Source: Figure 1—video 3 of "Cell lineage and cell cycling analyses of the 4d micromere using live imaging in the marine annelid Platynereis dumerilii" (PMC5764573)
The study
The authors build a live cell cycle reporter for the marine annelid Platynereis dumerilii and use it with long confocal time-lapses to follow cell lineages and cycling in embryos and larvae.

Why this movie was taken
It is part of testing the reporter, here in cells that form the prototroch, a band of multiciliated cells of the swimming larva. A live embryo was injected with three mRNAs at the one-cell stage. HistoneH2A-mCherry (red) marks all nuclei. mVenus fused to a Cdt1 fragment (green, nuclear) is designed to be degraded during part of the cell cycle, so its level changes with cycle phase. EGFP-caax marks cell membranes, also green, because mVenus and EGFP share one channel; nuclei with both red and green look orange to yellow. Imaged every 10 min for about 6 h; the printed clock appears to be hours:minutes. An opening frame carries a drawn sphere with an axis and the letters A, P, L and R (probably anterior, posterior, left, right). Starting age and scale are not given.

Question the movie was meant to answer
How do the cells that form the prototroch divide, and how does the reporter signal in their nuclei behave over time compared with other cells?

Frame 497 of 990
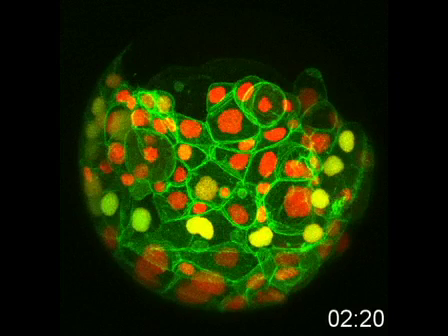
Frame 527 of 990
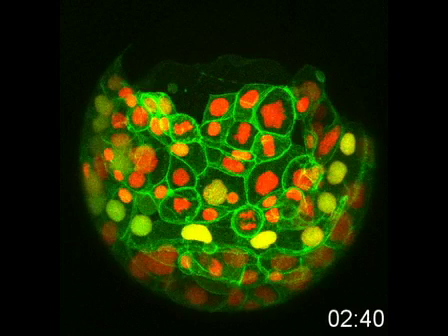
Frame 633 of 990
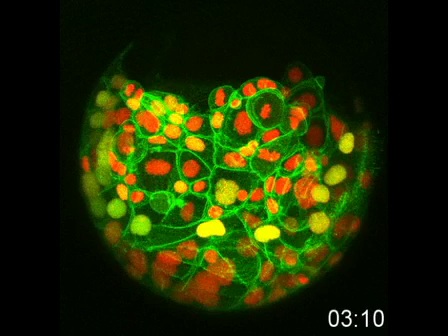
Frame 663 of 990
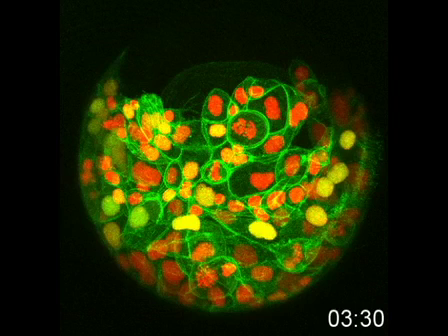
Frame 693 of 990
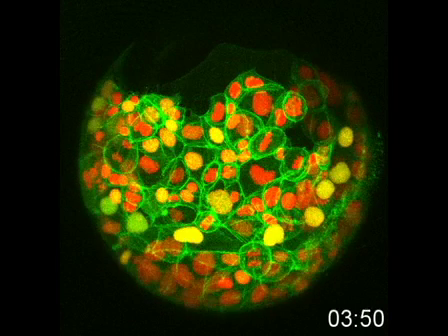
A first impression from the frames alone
A small non-belt cell at the notch rim gains mVenus to saturation and apparently stays undivided for about three hours. A small nucleus on the right rim of the notch holds moderate mVenus around 03:00, is clearly mVenus-rich by 03:30, and saturates the display by about 03:50. A matching bright nucleus stays there to 06:00 with no condensed chromosomes in the sampled frames, although the large cells beside it divide repeatedly. This is the time course of the belt precursor's daughters, started later and near the anterior pole. Inference: it may be among the first cells of the apical region to leave the cycle, such as an apical sensory or ciliated cell. Identity is by position between 10-minute frames, so a swap between neighbours is possible.

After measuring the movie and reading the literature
Small daughter cell brightens and shows no division
In a worm embryo, one small cell budded from a large dividing neighbour steadily fills with a cell-cycle marker and shows no division for about three hours while its neighbours divide repeatedly, probably a known kind of long pause or exit from the cycle.

What cannot be tested comes first. There is no DNA-synthesis label, 3D stack, marker or second embryo for this cell, so exit from the cycle and identity remain inferences.

The reported nucleus is real, and its birth can be seen. At 02:30 a large cell on the right rim of the dark notch is in anaphase, and at 02:40 one product is a small nucleus. Its green signal climbs from 113 of 255 to 236 at 03:30 and meets the display ceiling at about 03:50-04:00. A shared rise of about 1.4-fold runs through the embryo, but cannot explain this, because a neighbour stays at 62-89. In 20 of 20 steps to 05:50 the nucleus is smooth and uncondensed. At 06:00 two candidates compete, so the track ends there.

Nearby divisions give a clock. The mother divides at about 01:40, 02:30, 03:40 and 04:50. Her 01:40 bud is in mitosis at 03:00, 04:20-04:30 and 05:50. My earlier statement that this bud took 2 h 40 min was an error. The reported cell has gone about 3 h 10 min, around twice the longest local cycle measured.

Her four small daughters do not behave alike. The 01:40 bud stays red and cycles. The 02:30 and 03:40 buds become bright and are not seen to divide. The 04:50 bud rises unevenly and was watched for only an hour.

The paper supports prolonged G1 or G0 as the reading: the reporter goes in S phase and accumulates in ciliated cells and resting germ-cell precursors. Against exit stand three facts: 75.3% of counted cells were mVenus-positive without EdU, cycling cells can briefly exceed resting ones, and clipping hides later dips.

The claim that this is among the first apical cells to leave the cycle is weak. A left-rim nucleus crosses threshold earlier, and others follow. The nearest paper puts last divisions of early apical-organ cells at about 9-10 hpf. The starting age here is not given; from cilia onset I infer this birth is later. A rough fit puts the anterior pole near the cell, but the notch may be yolk or unlabelled tissue, and no cilium belongs visibly to the cell.

The other movies view the trunk side and cannot test the position. The source figures and passages opened do not mention this cell. I rate it a single, well-seen case of known behaviour.

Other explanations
1. Long G1, dividing after the movie ends. For: 75.3% mVenus-only cells; slow small daughters are ordinary. Against: about 3 h 10 min against 50-90 min for three-plus local divisions. About 0.25.
2. Different cells at the rim in succession. For: 10-min sampling, crowding, blobs merging at 04:40 (area 285) and ambiguity at 06:00. Against: it is next to the dimmer 03:40 bud, and separate from it, in most frames to 05:50. About 0.12 after 04:40, under 0.05 before.
3. Gain, depth or clipping. For: a shared 1.4-fold rise and a clipped display. Against: adjacent nuclei stay red, one at green 62-89. Under 0.05 for the rise itself.
4. Dying compact cell. For: lineage-fixed apoptotic cells in the episphere, last division at about 10.5-11 hpf. Against: smooth oval nucleus for three hours. About 0.03.
5. Not apical tissue. For: the notch is dim, bulging and nucleus-free, like yolk or unlabelled tissue in Fig 5 video 2. Against: authors' label and belt fit. About 0.4; bears on identity only.

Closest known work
Nearest: PMC6805352 (opened by passages), Platynereis episphere lineage. Ampullary cells last divide at about 9 hpf, large dorsal apical and first-axon cells at about 10 hpf, apical neurosecretory cells before 15 hpf. Same: individual cells near the apical organ stop dividing early, in a fixed lineage. Differs: no Cdt1 reporter; I cannot match this cell to a named one. What is left as new is only the reporter time course of this one cell and the mixed behaviour of four sister buds.
PMC3939940 (opened): apical tuft cells among the first in the apical plate to differentiate; tuft by 16 hpf. No live tracking.
PMC5764573 (source): same reporter logic, other cells.
PMC3348064: seen only in a search list, not opened; germ-cell precursors.

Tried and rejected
Gain drift as the cause: rejected, although a 1.4-fold shared rise exists. First to leave the cycle: rejected, a left-rim nucleus is earlier. My own 2 h 40 min benchmark: rejected after re-tracking, the bud divides about every 80-90 min. My wider claim that successive buds all arrest: narrowed, since 1 of 4 cycles and the 04:50 bud is too young and uneven. Germ-cell precursors: not favoured, they are trunk cells born at 5-8 hpf. Reversed A label: not supported by the belt fit.

